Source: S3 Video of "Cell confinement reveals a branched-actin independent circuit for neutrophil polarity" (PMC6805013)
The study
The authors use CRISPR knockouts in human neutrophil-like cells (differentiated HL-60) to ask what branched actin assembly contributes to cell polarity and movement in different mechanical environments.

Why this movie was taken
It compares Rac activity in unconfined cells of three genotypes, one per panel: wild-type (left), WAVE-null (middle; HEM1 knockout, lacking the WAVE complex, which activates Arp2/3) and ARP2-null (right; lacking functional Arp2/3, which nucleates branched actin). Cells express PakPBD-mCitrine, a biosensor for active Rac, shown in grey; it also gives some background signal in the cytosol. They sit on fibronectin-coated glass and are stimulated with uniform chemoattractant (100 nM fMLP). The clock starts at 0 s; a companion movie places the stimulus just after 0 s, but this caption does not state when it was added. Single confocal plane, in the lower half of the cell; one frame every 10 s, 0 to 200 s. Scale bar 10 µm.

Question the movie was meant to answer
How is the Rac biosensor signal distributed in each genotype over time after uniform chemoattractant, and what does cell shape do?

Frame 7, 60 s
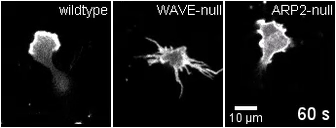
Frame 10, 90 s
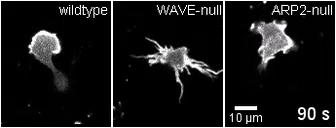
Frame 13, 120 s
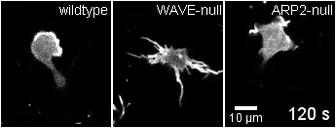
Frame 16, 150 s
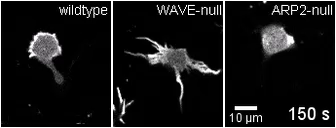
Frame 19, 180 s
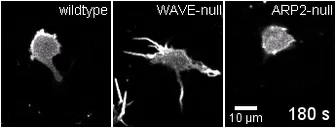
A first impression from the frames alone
Two Rac-rich corners shut off together while a third site grows, suggesting that competition survives without Arp2/3. Frames: two separate corners are the brightest sites at 100-120 s. Both fade at 130-140 s, while the side band present at 110-120 s becomes one intense cap by 140-160 s. Established: winner-take-all behaviour is usually attributed partly to branched actin and membrane tension. Inference: near-simultaneous loss at two sites with gain at a third looks like competition for a limiting component or a long-range inhibitor, so some focusing machinery may work without Arp2/3 while the winner is not stabilised. Chance independent timing, or cytoplasm squeezed into the cap as the cell contracts, are alternatives.

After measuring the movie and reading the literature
Rac cap appears as an Arp2/3-lacking cell shrinks
In one cell lacking Arp2/3, three Rac-rich corners collapsed as the cell shrank, and a fourth corner that had been bright earlier lit up again for about 40 s; neither competition between corners nor shrinkage-triggered focusing was supported in the other cells measured.

A neutrophil normally ends with one front because growing fronts suppress each other, an effect usually credited to branched actin and membrane tension. The first reader saw, in one cell without Arp2/3, two Rac-rich corners go dark while a side corner brightened, and suggested that competition survives.

First, what failed. Cause cannot be tested here: there is no actin, myosin or membrane marker. The test I could run for my own explanation, aligning cells in the companion field S4 to moments of shrinkage, did not support shrinkage-triggered focusing: 2 of 18 ARP2-null tracks shrank enough, and polarity rose in 0 of 2. The late rise in polarity was not found in S4 either.

What is seen, in one cell: both top corners lose most of their bright signal between 120 and 130 s, and the side rises from 5.0 to 17.9 one frame later. But the side had been brighter at 80-90 s (about 27), together with the top corners, and dimmed before they did. A fourth corner went out first. Total bright signal fell from 65 at 100 s to 9 at 130 s and recovered only to about 30, while the footprint shrank 38%. The cap then advanced about 2.3 µm and vanished by 180 s. Most signal was lost, not handed over.

Competition predicts that distant edge sites change in opposite directions. In 15 ARP2-null tracks they changed together (+0.106, se 0.035), whereas adding a 25% transfer gave -0.120. Remote gain followed 8 of 36 losses, against 5.8 expected. A marginal lag-one value (-0.045, se 0.022) points the other way, and wild type shows no negative value either, so weak competition may be hidden.

The best reading, at 45%, is that the cell withdraws most corners as it shrinks and one re-protrudes, perhaps as a bleb. Independent timing is close behind. In HL-60 cells, contraction at one end can recruit this Rac probe at the other, but that was optogenetic and with Arp2/3 present. In latrunculin-treated HL-60 cells two Rac sites do not compete, which also speaks against the proposal.

The paper prints this cell in Fig 3C, with polarity 0.10 at 150 s and 0.02 at 180 s; Fig 3D shows a small late rise for 228 ARP2-null cells, its bands overlapping the earlier plateau. The passages read describe only diminished polarisation. S1, S3 and S4 Figs add nothing on site-to-site competition on glass. What remains is small: the order of loss and regrowth in one cell, and an open question whether the late rise follows shrinkage.

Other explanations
1. Independent transient sites with chance timing, about 33%. For: side varies independently of the top corners (level r 0.16-0.17, increment r 0.01-0.08); no lag-0 trade-off among remote sectors in 15 S4 tracks. Against: three sites lost within 20-30 s during one shape change. 
2. Competition for a limiting component or long-range inhibitor, about 8%. For: lag +1 correlation of top loss with side gain -0.45 in this cell, best of seven lags and essentially one event; S4 ARP2-null lag-1 mean -0.045 (se 0.022, 15 tracks), marginal. Against: coexistence at 80-90 s; total not conserved; S4 lag-0 remote correlation +0.106 (se 0.035), which an added 25% transfer turns to -0.120; 8 of 36 loss events had a remote gain, against 5.8 expected. Limit: wild type shows no negative value either (+0.142), so common-mode changes can hide weak competition. 
3. Membrane folding or focus change, about 11%. For: a faint side tip withdraws at 110-130 s; single plane; no membrane marker. Against: the cap edge then advances. 
4. Cytoplasm squeezed into the cap, about 3%. Against: cap is clipped at 255 while the core is about 145, so it is at least 1.75x brighter than the cell body. No volume marker, so not formally tested.

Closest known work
Nearest: PMC6805013 (source, opened): the same cell in Fig 3C and a late rise in Fig 3D. Left as new: only the order in which sites are lost and regained in this one cell, and the remark that the late rise is undiscussed in the passages read. 
PMC10553818 (opened, passages): HL-60 cells with two opto-PI3K sites; with latrunculin the Rac responses are correlated with no action at a distance, whereas migrating cells show mutual exclusion. Same question; differs in blocking all actin and using undifferentiated cells. Argues against the proposed interpretation. 
PMC13279283 (opened, passages): local Rho activation causes contraction, blebbing and PakPBD recruitment at the far end. Same cell type and probe; differs in being optogenetic with Arp2/3 present. Closest to my explanation. 
PMC4900667, PMC10150694, PMC4072770 (search openings only, not opened): tension as long-range inhibitor in neutrophils; leading-edge competition in branched channels; amoeboid-like protrusions after Arp2/3 inhibition in epithelial cells.

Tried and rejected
Site correlations in the main cell; 12-sector correlations in S4 for three genotypes, repeated with time-shift nulls, injected transfer and handover counts. The a check drop-event test gave no remote change in ARP2-null (-0.06, se 0.22; 132 events) and negative values in wild type and WAVE-null, meaning falls together. Late polarity rise was sought in S4 and not found: 0.103 at 20 s declining to 0.071 at 140 s and 0.066 at 160 s. Alignment to footprint loss came out against focusing by polarity: 0 of 2 ARP2-null, 7 of 13 wild-type and 3 of 5 WAVE-null cells rose. In the main cell my version of the paper's score rises to only 0.068 at 140 s and 0.048 at 150 s, lower than the printed 0.10 (clipped pixels, different segmentation). Limits of S4: grey recovered through an approximate Fire table (median residual 17 levels), touching cells merged, very bright cells (mean above 225) excluded, area jumps over 40% per frame break tracks. Searches: checks.

